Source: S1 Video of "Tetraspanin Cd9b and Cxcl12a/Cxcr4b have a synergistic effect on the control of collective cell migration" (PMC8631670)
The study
The authors make zebrafish mutants of cd9a and cd9b, singly and together, and test what these genes do in the posterior lateral line primordium, a group of about 100 cells that travels along the horizontal myoseptum of the embryo flank, and whether they act with Cxcr4b/Cxcl12a chemokine signalling.

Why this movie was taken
It is the wild-type reference for a matching movie of cd9a; cd9b double mutants. The living, anaesthetised embryo carries cldnb:gfp (the methods list the line as -8.0cldnb:LY-EGFP); GFP (green) is expressed in the primordium and newly deposited neuromasts. Single panel, confocal z-stacks through the depth of the horizontal myoseptum, 20x objective, embryo mounted on its side. The caption gives 30–38 hours post fertilisation, one image per minute and a length of 420 min; these do not fully agree with each other or with the 281 frames in the file, so the time per frame is uncertain. No clock or scale bar is visible.

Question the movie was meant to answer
How does the primordium move, and how are its cells organised over time, in a wild-type embryo?

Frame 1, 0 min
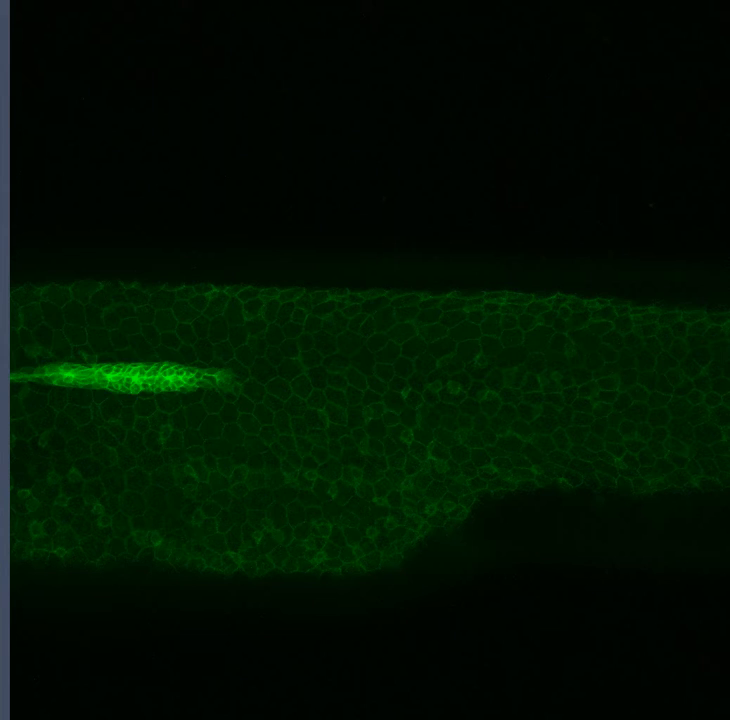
The posterior lateral line primordium is a cohesive group of about 100 cells that travels tailward beneath the skin along the horizontal myoseptum, laying down the sense organs (neuromasts) of the flank. From other work, its cells follow a stripe of the chemokine Cxcl12a. Leading cells sense it through Cxcr4b, while Cxcr7b in the rear removes it, so the group makes its own gradient. Fgf signalling behind the front, kept in check by Wnt at the front, gathers cells into apically constricted rosettes, which are later deposited as proto-neuromasts joined by thin chains of interneuromast cells. This wild-type embryo sets the normal pace and order against which loss of Cd9, a tetraspanin that may organise adhesion or receptor proteins in the membrane, can be judged.

The primordium is already elongated and compact over the yolk extension, its tapered front pointing toward the tail. Cldnb:GFP outlines its small, tightly packed cells far more strongly than the broad polygonal skin cells over them. Brighter patches along its midline are probably membranes converging at rosette centres. Behind, it narrows into a thin strand, probably trailing cells being left as interneuromast cells. Direction and speed cannot yet be judged from one frame.

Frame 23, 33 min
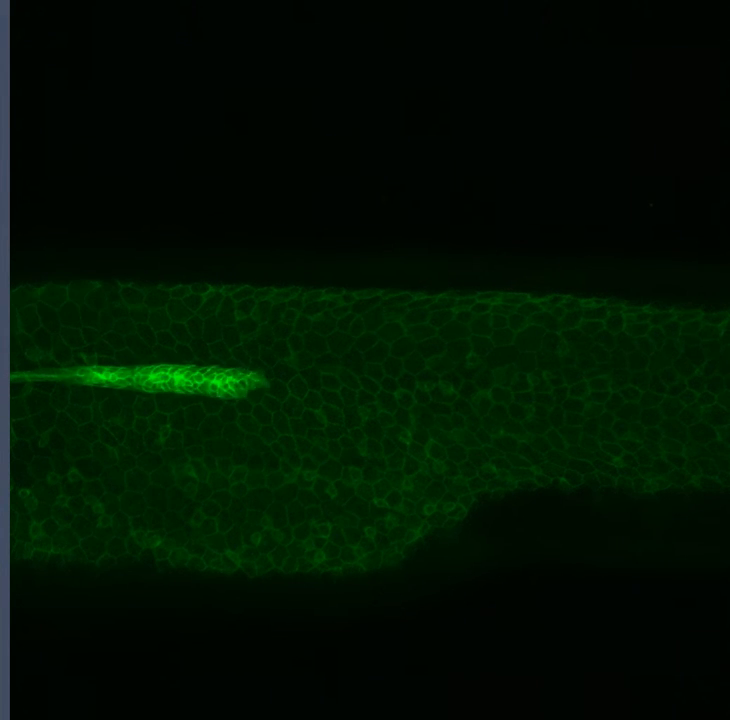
The primordium is crawling tailward as one cohesive tissue. Its front advances by roughly a fifth of the group's length, while the overlying skin cells stay in place, so this is true migration and not drift of the embryo. Progress is steady, without a visible pause, as expected if leading cells keep pulling along the chemokine stripe and cell–cell adhesion passes that traction back.

The front changes from a thin taper to a broader, blunter end with a short tip. The Cldnb:GFP foci behind it advance slightly farther than the tip, so following cells are closing up behind the leaders. Near the rear, Cldnb:GFP concentrates into a more distinct focus, supporting membranes gathering at a rosette centre. This rear focus covers somewhat less distance than the tip and about three-quarters of that of the foci ahead, so its gap to the next rosette grows by about a quarter. It is beginning to lag, but no neck isolates it and no neuromast has been deposited. The thin strand behind it lengthens, consistent with trailing cells being stretched or left as interneuromast cells.

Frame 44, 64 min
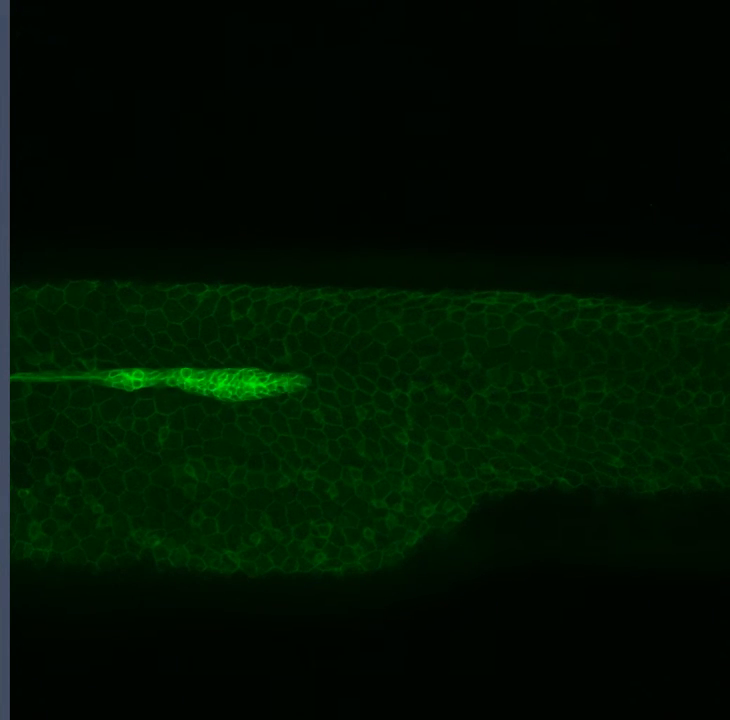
The primordium is beginning to release its rearmost cells as a proto-neuromast. A neck forms between this cluster and the main group and becomes distinct in the second half of the interval. The front keeps a steady pace, while the cluster first nearly keeps up and then advances only about half as fast over the last ten minutes or so. The cluster is still moving and attached, so deposition has started but is not complete. In other work, trailing cells lose Wnt activity and with it their drive to migrate, while adhesion keeps them together as a rosette; the late slowing fits that. The thin strand behind continues to lengthen.

The front tapers again as leading cells extend ahead of a ventral bulge that hardly advances, leaving the group widest near its middle. The blunt front noted earlier was therefore transient. A few cells in the cluster and beside the neck show rounder Cldnb:GFP outlines, possibly before division, though no division is seen.

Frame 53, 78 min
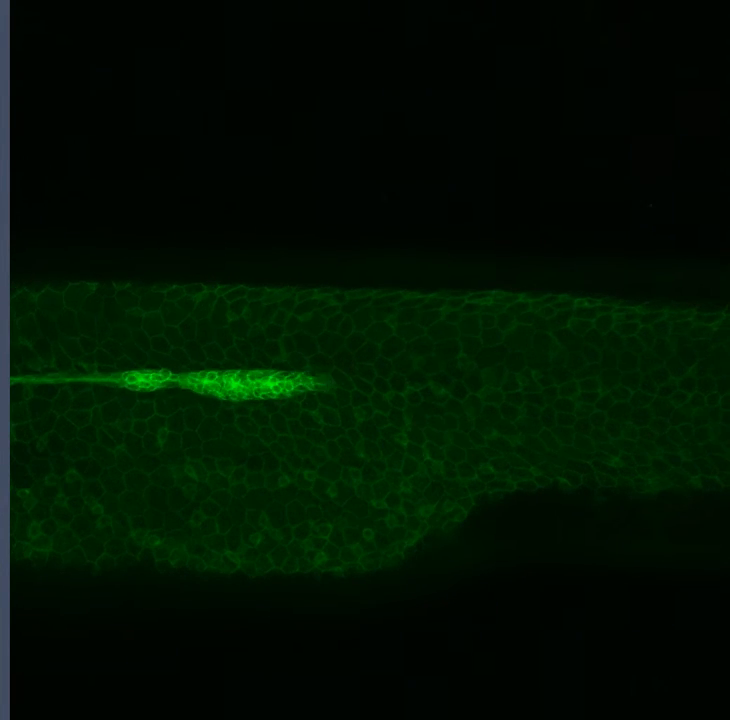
The proto-neuromast is still being towed. Its focus advances about two-thirds as far as the leading tip, so the slowing noted earlier has not deepened into a stop. The neck in front of the cluster narrows, becoming sharp about halfway through the interval, but cells still bridge it. Separation here is therefore a gradual loss of pace under continued attachment, not an abrupt break. Probably the cluster's own motility is fading while adhesion through the neck passes on pull from the main group; these outlines cannot separate the two.

The rounded cells seen earlier now divide. At about 66–68 min the large round cell at the dorsal rear of the main group is replaced by two smaller outlines side by side, and at about 69–70 min the two round cells within the cluster also give way to groups of smaller outlines, probably by division. Cells in a rosette can thus divide while it is being released. One rounded cell sits at the cluster's front edge, beside the neck, from about 72 min.

In the main group, the leading cells move on faster than the broad ventral bulge and the contour evens out, while the group keeps its length. Several bright Cldnb:GFP foci persist there, consistent with further rosettes in line.

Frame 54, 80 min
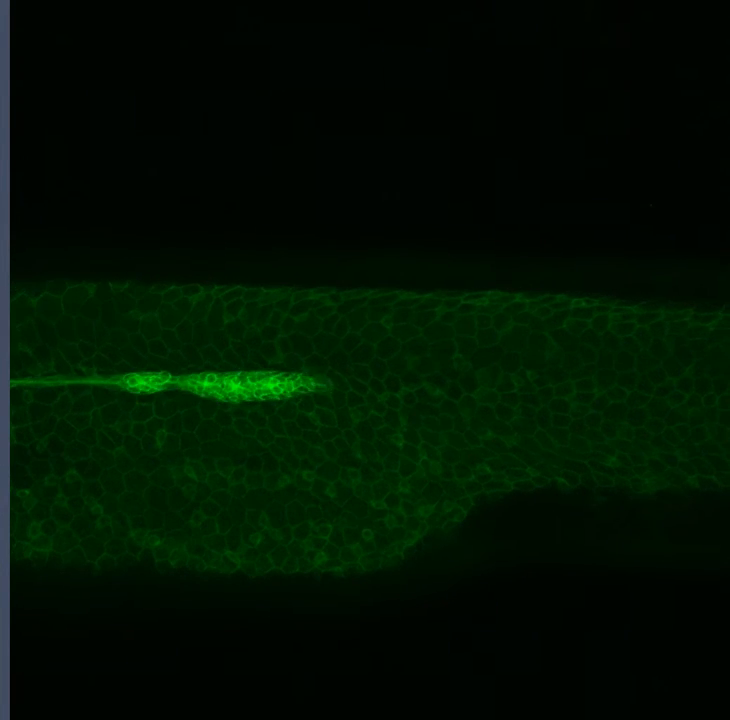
The primordium is still towing its rear proto-neuromast, and nothing in its organisation changes visibly over this short interval. The leading tip creeps tailward by less than a cell diameter and the cluster barely moves. That difference is too small to show whether the cluster is slowing further. Cells still bridge the narrow neck, so deposition remains incomplete.

The bright Cldnb:GFP foci in the main group keep their spacing and their place among neighbouring cells. This supports stable sites where membranes converge, as expected of rosette centres, over chance overlap of outlines, although apical constriction itself is not resolved. The rounded cell beside the neck now looks slightly more oval, but no partition or paired daughter cells appear, so division remains unproven. The slight ventral shift of the primordium is probably a small movement of the embryo or a change in focus, not a turn in migration.

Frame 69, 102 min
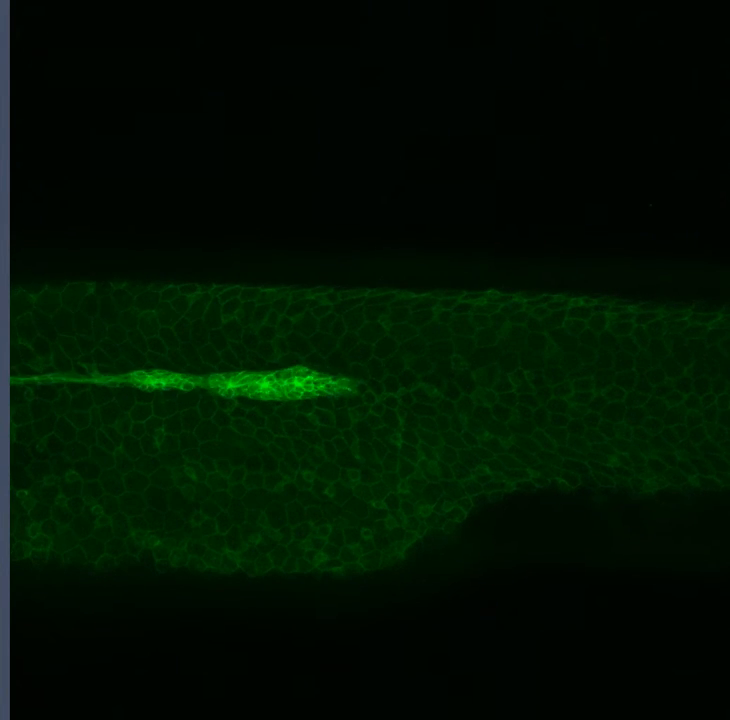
The proto-neuromast is falling further behind while the main group moves on at full pace, so deposition has progressed clearly. The cluster's middle advances only about two-fifths as far as the leading tip, against about two-thirds earlier. It also becomes longer and thinner, and the narrow neck draws out into a longer bridge of cells. Stretching of both suggests that adhesion still passes on pull from the main group while the cluster resists or crawls less; cells rearranging within it could also lengthen it. The cluster still creeps tailward, so it is not yet fully deposited.

A cell on the cluster's ventral side divides: it is round from about 86 min, and at about 100 min two smaller outlines separated by a partition replace it. Another ventral cell, at the cluster's front, becomes oval and rounder from about 94 min. The rounded cell beside the neck loses its distinct outline early on, without resolvable daughters.

The main group nearly keeps its length, and about three bright Cldnb:GFP foci travel with it at nearly constant spacing, strengthening the case for rosette centres carried in line. A dorsal bulge grows in its front half, probably local crowding or rearrangement of cells, and it advances with the group.

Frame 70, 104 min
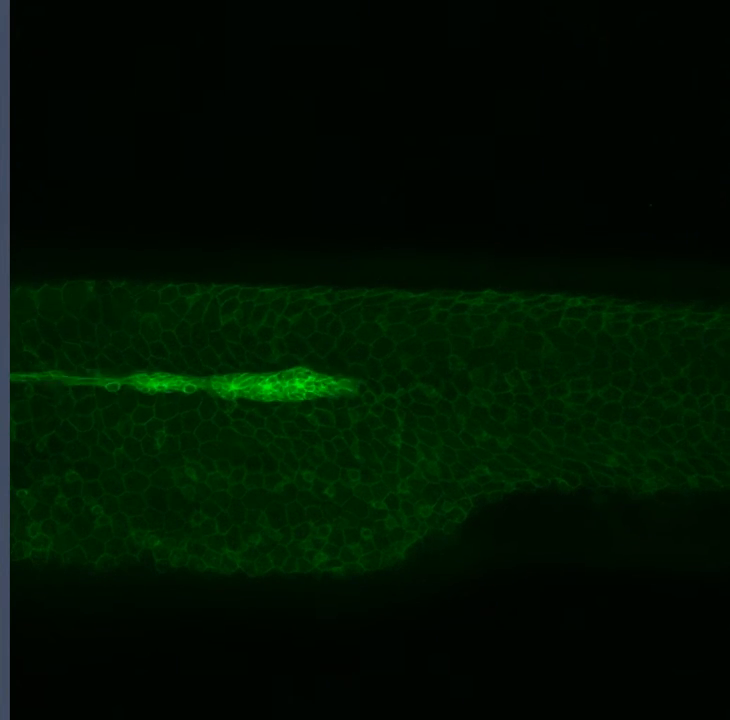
Two cells linked to the proto-neuromast are rounding up, probably for division. One, on the ventral side of the trailing strand just behind the cluster, shows a distinct round Cldnb:GFP outline where none was evident two minutes ago. The other, at the cluster's front ventral edge beside the neck, was already outlined as an oval and is now rounder and clearer. Mitotic rounding, as cortical tension rises and adhesion loosens, can be this quick. A cell moving into focus, or one rounding before extrusion or death, could look similar, and neither shows a partition or daughters. Whether the front cell is the one that lost its round outline earlier cannot be told.

The rest of the tissue changes little. The main group's rosette foci creep tailward by less than a cell diameter with their spacing kept, while the cluster stays almost in place and joined through the drawn-out bridge. The interval is too short to judge further slowing, but both rounded cells remain attached, so rounding does not visibly break cohesion.

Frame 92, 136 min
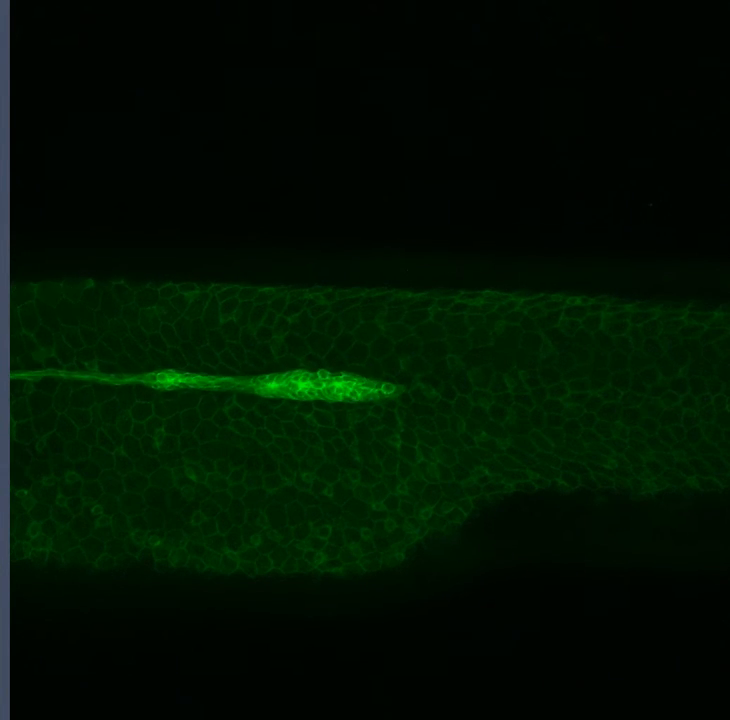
The proto-neuromast is now being left behind through a chain of cells. Its bright Cldnb:GFP focus creeps tailward a third to two-fifths as far as the leading tip, much as before, while the main group keeps going. The connection becomes a long, thin bridge, probably future interneuromast cells, and remains unbroken, so deposition is not yet complete. The earlier lengthening of the cluster has reversed: it is now shorter and centred on one clear focus. Its rear cells probably draw toward the rosette centre while its front cells join the bridge.

Both rounded cells linked to the cluster divide. The one at its front elongates and gives way to smaller outlines at about 106–108 min, probably two daughters. The one on the trailing strand shows two outlines with a partition at about 112–116 min, and these then flatten back into the strand. Mitotic rounding was thus the right reading, and neither division breaks the chain.

In the main group, foci advance together with the front, and the dorsal bulge flattens by about midway, supporting a passing rearrangement of cells. New round cells appear late on the dorsal margin and at the leading tip. These are probably mitotic; if so, even a leader can round up while the group stays cohesive.

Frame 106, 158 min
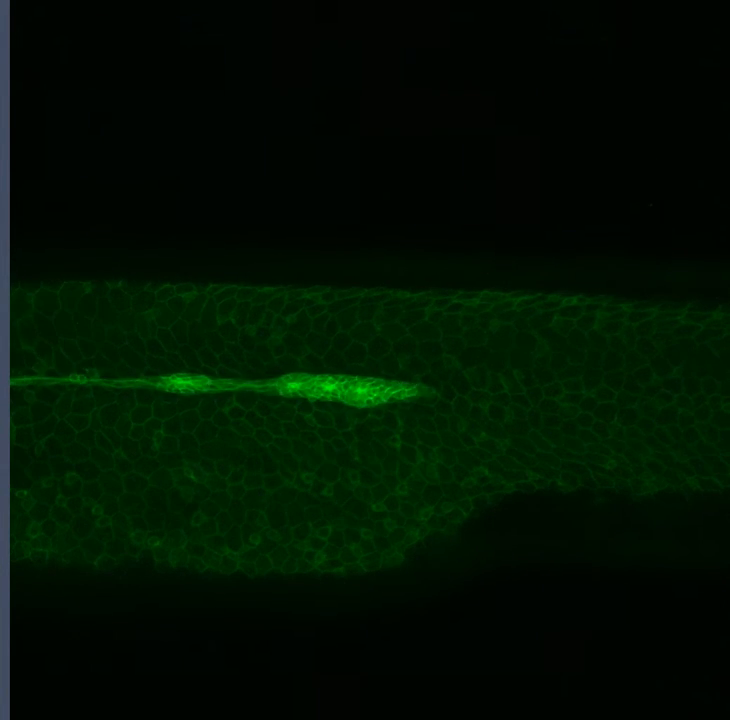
A leading cell divides at the very tip, and the front pauses while it does so. Its round outline hardly advances from about 140 to 150 min, while the Cldnb:GFP foci behind it keep moving steadily. At about 147 min two smaller outlines separated by a partition replace it, and from about 152 min the tip tapers and surges tailward as the daughters and their neighbours resume migration. Because the followers never stop, traction is probably not confined to the foremost cell; in other work, cells behind the front also extend lamellipodia [PMC7688310]. Cells meanwhile crowd into a ventral bulge in the front half. The dorsal round cell is replaced at about 140 min by two smaller outlines, so it has probably divided too.

The proto-neuromast is towed about two-fifths as far as the main group's foci, little changed from the previous interval, so its lag is steady. The bridge lengthens but holds, keeping deposition incomplete. On the trailing strand well behind the cluster, a cell rounds up at about 147 min, elongates, and by 158 min is two outlines side by side. It divides in place, so cells left behind on the strand remain able to proliferate.

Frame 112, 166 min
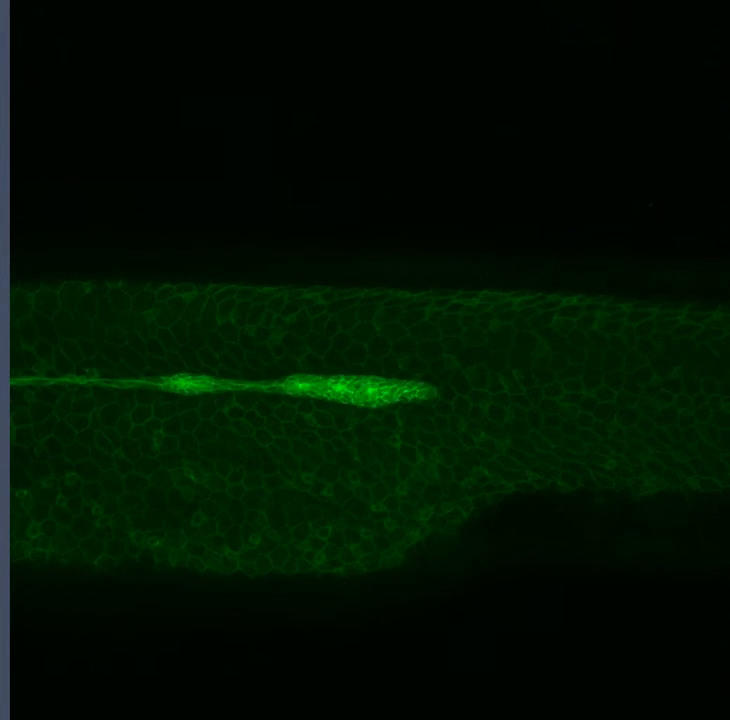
The main group moves on as a unit after the earlier surge. The leading tip, the Cldnb:GFP foci and the ventral bulge all move tailward by about one small cell diameter, with order and spacing kept, so the followers have neither caught up nor fallen back. The tip changes from a thin taper to a fuller, blunter end without losing pace, probably as cells just behind it fill the front. Similar blunting was seen earlier, so it probably belongs to normal migration, although a faint tip passing out of focus could exaggerate it. The rosettes apparently travel as coherent units while the front cells around them rearrange.

The proto-neuromast advances only about a quarter to a third as far, so the unbroken bridge stretches a little more and deposition remains incomplete. Eight minutes is too short to call this a stop. On the trailing strand the two daughter cells lose their round outlines and flatten back into the strand.

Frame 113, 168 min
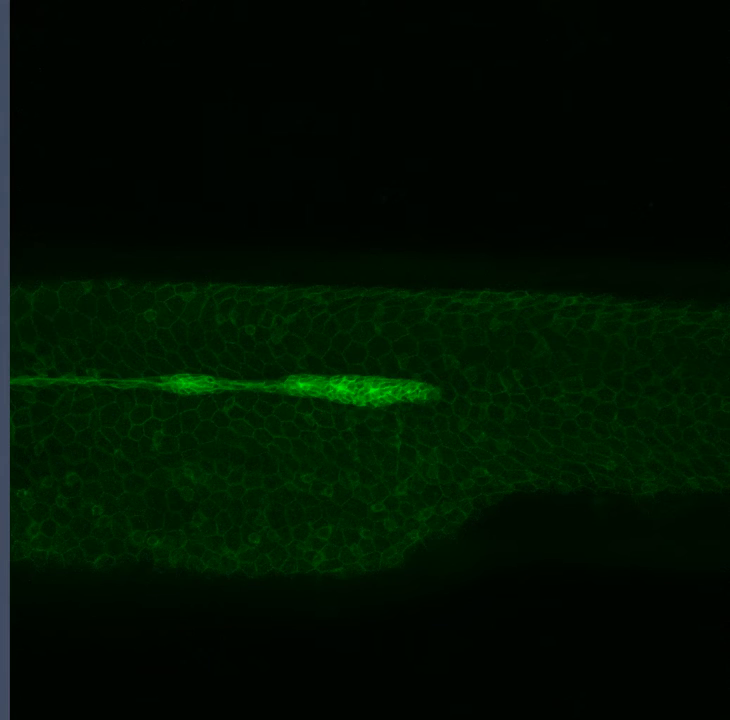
The primordium keeps creeping tailward without visibly changing its organisation. The leading tip gains at most about one small cell diameter, and the Cldnb:GFP foci behind it about as much, so this is neither a surge nor a pause. About three foci keep their order and spacing in the main group, again consistent with rosettes carried as units.

The proto-neuromast barely moves and stays joined through the unbroken bridge, so deposition remains incomplete. Its outer cells and those of the bridge show long, narrow outlines along the migration axis, consistent with tension passing through their adhesions, though elongation alone does not measure force. Membranes look crisper throughout, including in the overlying skin, so this is an image-sharpness effect and not a rise in junctional Cldnb:GFP. Small round outlines in the dorsal skin, previously only blurred patches, probably become clearer for the same reason and need not be new mitoses.

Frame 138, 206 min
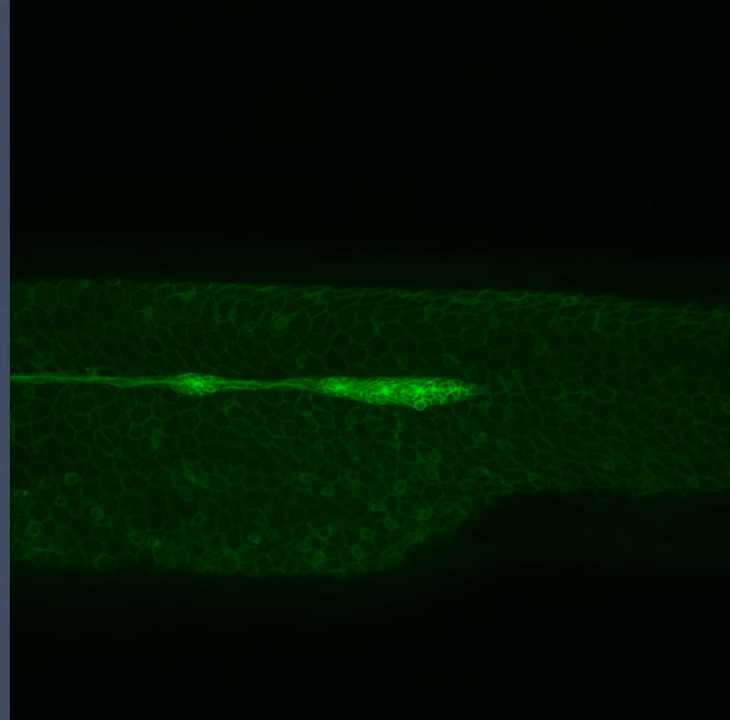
The main group keeps migrating steadily while the proto-neuromast comes close to staying in place, creeping tailward only about a fifth to a quarter as far as the leading tip. The bridge therefore grows by nearly half its length and thins without breaking, so deposition is far advanced but not complete. The cluster also gathers around one bright focus and shortens slightly. Probably its cells are drawing in around the rosette centre, with those at its edges joining the bridge as future interneuromast cells.

The main group's two front Cldnb:GFP foci keep pace with the tip, but its rearmost focus covers only about four-fifths of their distance, so the gap in front of it grows by about a fifth. No neck has formed there, so this is only a first lag of the likely next rosette to be released.

From about 194 min, a cell at the ventral margin below the front focus rounds up and bulges outward, probably for mitosis, though no partition is resolved. It travels with its neighbours and the front stays tapered, so rounding at the flank does not visibly slow migration, unlike the earlier division at the tip.

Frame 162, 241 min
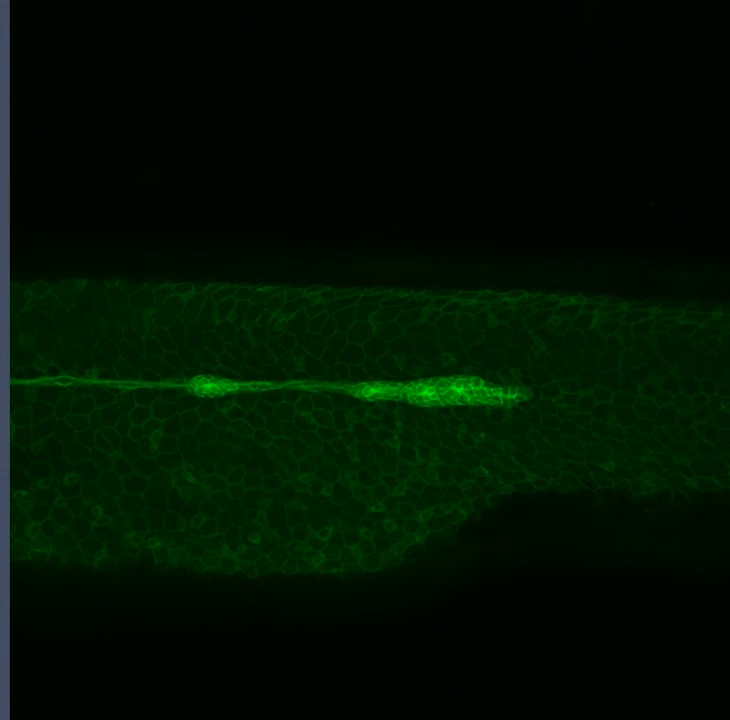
The main group is beginning to release its second rosette, the rearmost one expected to go next. A narrowing appears in front of its Cldnb:GFP focus from about 224 min and becomes a distinct neck. The focus covers about four-fifths of the distance of the foci ahead in both halves of the interval, and about two-thirds of the tip's. This resembles the first release: a rosette lags while cells still bridge the neck, probably through fading motility within a cohesive cluster.

The first proto-neuromast becomes more compact but still creeps, about a quarter as far as the tip, so it has not settled. Its bridge lengthens only modestly because the group's rear is slowing too.

Ahead of the new neck, a dorsal bulge grows and ends in a step, where the front narrows into a slender tongue of leaders. Losing the rear cells therefore does not visibly slow the front. The rounded ventral cell loses its bulging outline by about 210 min without resolvable daughters. A second cell, dorsal to the front focus, is round from about 214 min and is replaced by smaller outlines at about 226 min, so it probably divides.

